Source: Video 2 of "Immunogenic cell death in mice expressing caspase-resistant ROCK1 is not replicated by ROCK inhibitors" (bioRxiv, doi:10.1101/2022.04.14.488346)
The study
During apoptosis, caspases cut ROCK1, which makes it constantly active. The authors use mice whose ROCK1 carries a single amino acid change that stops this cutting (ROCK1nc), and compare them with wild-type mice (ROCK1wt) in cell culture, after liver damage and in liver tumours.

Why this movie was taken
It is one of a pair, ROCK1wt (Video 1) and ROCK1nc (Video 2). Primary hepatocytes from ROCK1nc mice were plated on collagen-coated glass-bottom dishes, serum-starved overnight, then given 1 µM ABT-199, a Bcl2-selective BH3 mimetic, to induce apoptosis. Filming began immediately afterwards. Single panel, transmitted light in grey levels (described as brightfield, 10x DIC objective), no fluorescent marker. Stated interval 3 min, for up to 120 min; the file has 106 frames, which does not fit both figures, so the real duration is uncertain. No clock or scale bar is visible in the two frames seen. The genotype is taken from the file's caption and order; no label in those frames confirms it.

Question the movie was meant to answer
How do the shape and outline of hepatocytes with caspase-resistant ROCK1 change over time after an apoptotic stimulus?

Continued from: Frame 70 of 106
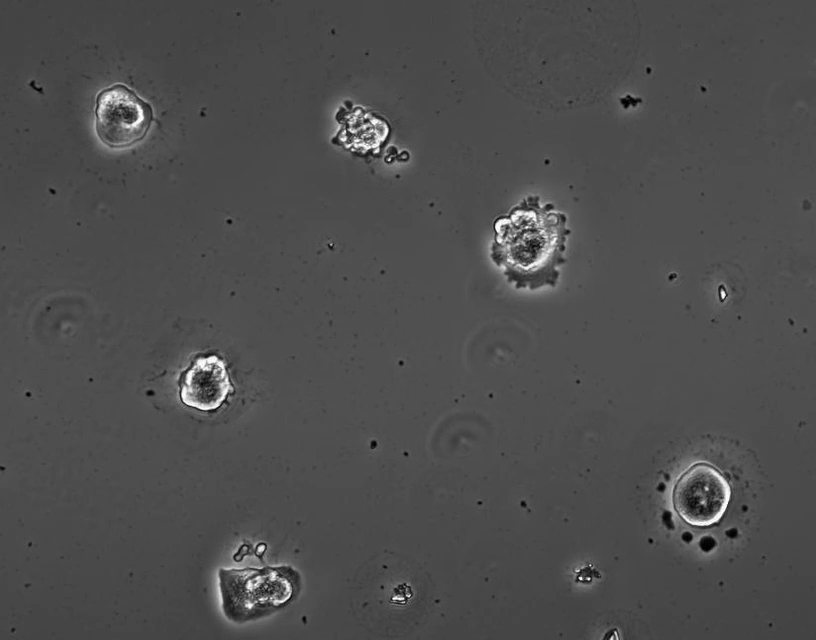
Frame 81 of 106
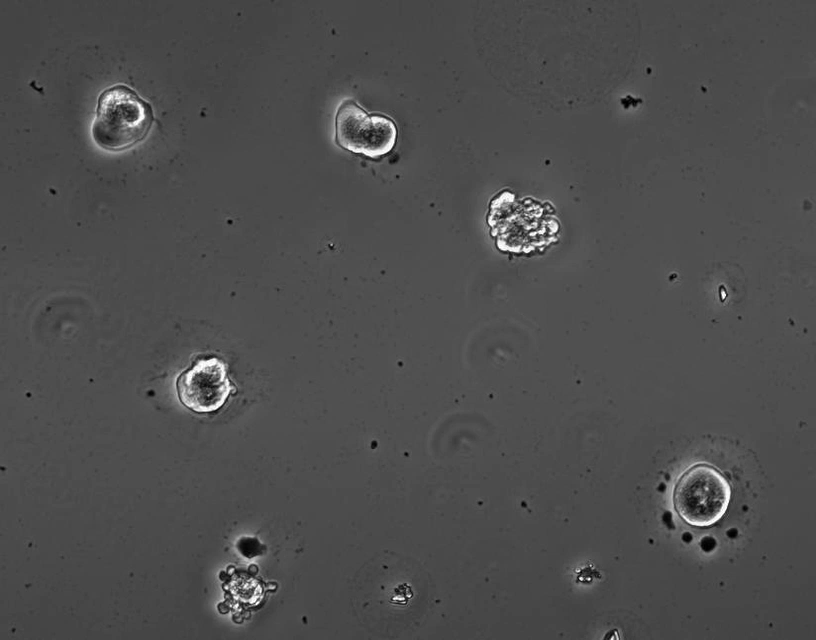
Contraction now takes the last spread hepatocyte, the lower group's flat partner. It keeps its corners at first, draws in within about two frames, then breaks into stalked bulges around the refractile mass. Both cells are probably dying, which weakens the engulfment reading. The initially rounded cell reels in its lobed fringe in steps, leaving brief retraction fibres, while blebs spread over its whole surface and keep changing shape. If the genotype holds, vigorous blebbing continues without ROCK1 cleavage.

The cleft pair abruptly stops blebbing: within about two frames its crowded bulges give way to two smooth bodies, one broad and pale. Loss of cortical tension plus water entry probably explains this, suggesting early secondary necrosis, though leakage is untested. Its beaded fragment becomes a dark, rounded body against the mass, as do the lower group's outer beads in place, so "stays apart" no longer holds for my best apoptotic-body candidate.

The solitary sphere's crescent swells further, and the left pair's mass gains a small smooth bulge. The lipid-rich sphere is unchanged.

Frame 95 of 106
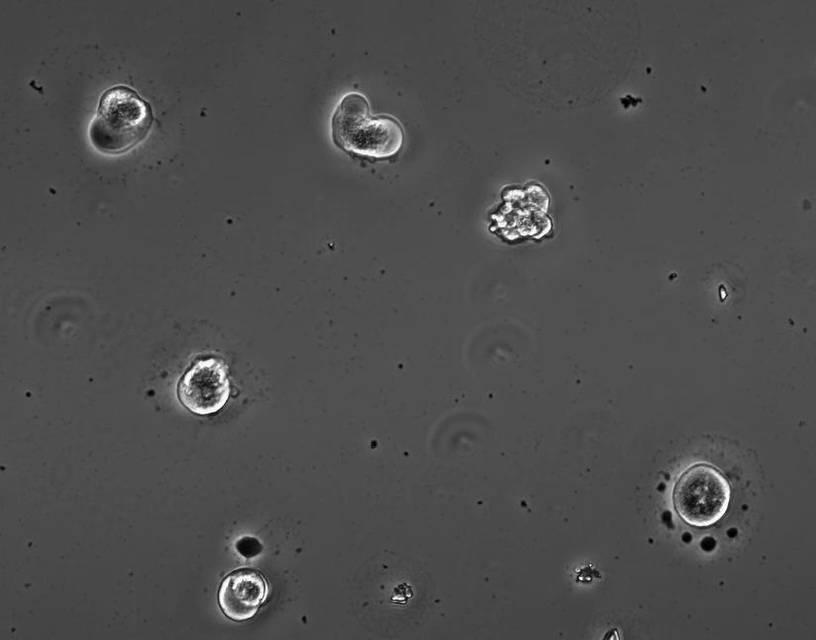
The lower group's dying mass switches from blebbing to smooth rounding, probably as cortical contraction fails. Its stalked bulges persist briefly, then collapse within about five frames into one smooth body with a clear crescent around a refractile core. The solitary cell formed a similar crescent, so this shape does not require one cell to engulf another.

The initially rounded hepatocyte still blebs and shifts on the collagen, so its hold is weak. It briefly throws out stalked processes, and one rod anchored to the collagen breaks, leaving two dark beads beside the body for about three frames. The body then lurches over that spot in a single frame and the beads are no longer seen, so they were probably taken back or covered rather than released for good. Its bulges then become fewer and broader as the body compacts, suggesting blebbing is subsiding.

The cleft pair's pale lobe enlarges and its brighter lobe gains a clear cap and dims, strengthening the case for swelling toward secondary necrosis, though membrane rupture is not shown. The left pair's mass rounds, while the lipid-rich sphere stays refractile and unchanged, so late stages remain asynchronous.

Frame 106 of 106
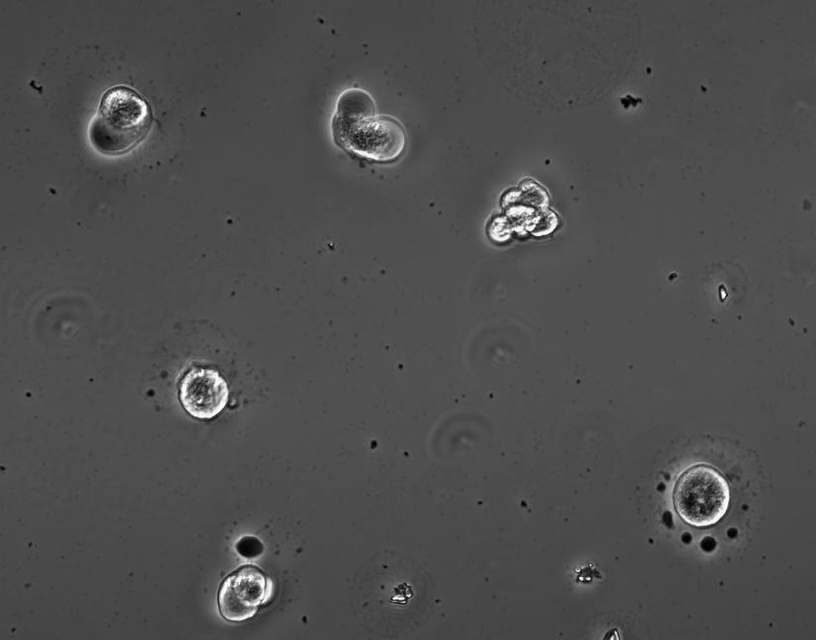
Cortical activity winds down as the last blebbing cell enters a coarser, slower phase. The initially rounded hepatocyte's crowded bulges give way within about four frames to a few large lobes, which then keep rearranging but stay attached. Fewer, broader blebs probably mean that cortex reassembly and contraction are weakening. The left pair's mass smooths and tightens into a small refractile sphere, so it has not begun obvious swelling.

The cleft pair's pale lobe and clear cap enlarge gradually, which fits continued water entry. The lower group's refractile core rounds up and bulges at the surface late on, while the solitary sphere changes little and the lipid-rich sphere remains intact. Visible disintegration is therefore not inevitable by the end.

Every hepatocyte followed has now contracted, most with blebbing. If the genotype holds, ROCK1 cleavage is not essential for either; relative strength or timing needs the wild type. Hepatocytes depend strongly on Bcl-xL and Mcl-1, so without untreated controls, starvation or imaging stress could also contribute to this death.

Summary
Spread hepatocytes balance adhesion to collagen against actomyosin tension. ABT-199 should free BH3-only proteins to activate BAX/BAK and caspases. Uncleaved ROCK1 could still respond to RhoA, and ROCK2 or MLCK could also drive myosin. Times assume 3 min per frame; a 120 min movie would make them about 2.6-fold shorter.

Most cells first stayed spread, some ruffling, and the initially rounded cell spread further until about frame 38. The lipid-rich cell contracted by frame 14 (39 min) and the solitary cell by frame 17 (48 min). The left pair collapsed one cell at a time by frames 30 and 44 (87 and 129 min), the cleft pair from frame 45 (132 min), and the lower group at frames 56 and 75 (165 and 222 min). Margins usually withdrew within a few frames, leaving retraction fibres or adherent remnants. Most cells then blebbed, probably as cortical pressure pushed membrane off weakened cortex. Blebbing later gave way to smooth spheres or, in three places by frame 106 (315 min), to pale blisters, probably from failing contraction and water entry. The initially rounded cell was still coarsely lobed.

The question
After ABT-199, these hepatocytes pass from broad, flat outlines (frame 1) to retracted, spiky or lobed ones (frames 21 and 44), then to compact, blebbing bodies (frame 56), and finally to smooth spheres, blistered bodies or coarse lobes (frame 106). The order varies: the initially rounded cell blebbed while still attached, and the lipid-rich cell never blebbed visibly. If the genotype holds, ROCK1 cleavage is not essential for retraction or blebbing, although neither reports force.

The companion ROCK1wt movie gives a partial comparison, by eye and in one field each. Eleven wild-type cells went from first margin withdrawal to a compact body in about 1 to 4 frames, and all blebbed; one contact cluster was left out because it kept a flat extension to the end. Here five of nine cells took about 3 to 4 frames, but the lipid-rich cell, one cleft cell, the solitary cell and the initially rounded cell took roughly 7, 9, 10 and 35. Slower collapse in some cells fits weaker contraction: in fibroblasts, uncleavable ROCK1 abolished the apoptotic rise in myosin light chain phosphorylation and in force (PMC8087448). A lasting loss of blebbing is not obvious in this field, and blisters also form in the wild type. Starting shapes and cell contacts differ between the movies, the frame interval is uncertain, and apoptosis itself is unconfirmed without a caspase marker or untreated control.

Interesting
First, adherent remnants of the lipid-rich cell, paddle-shaped at frame 21, persist and most are round by frame 106. They may be membrane-sealed fragments that relaxed as adhesion or actin was lost. I am confident that they persist, but less so that they are sealed. Membrane and actin dyes, annexin V and a ROCK inhibitor would test this.

Second, touching cells collapse separately, yet recoil toward their contact. Cell-cell adhesion may outlast matrix adhesion, while the death decision stays cell-autonomous. The asynchrony is clear; the adhesion mechanism is a guess. E-cadherin and paxillin reporters, imaged with a caspase-3 sensor, would test it.

Third, the lipid-rich cell stays smooth and refractile long after contracting, while others bleb and blister. Lipid load, caspase activity or ATP might set this fate. With one such cell, my confidence is low, and fast blebs could be missed. Lipid dye, caspase and ATP sensors, and propidium iodide, followed in many cells at shorter intervals, would help.

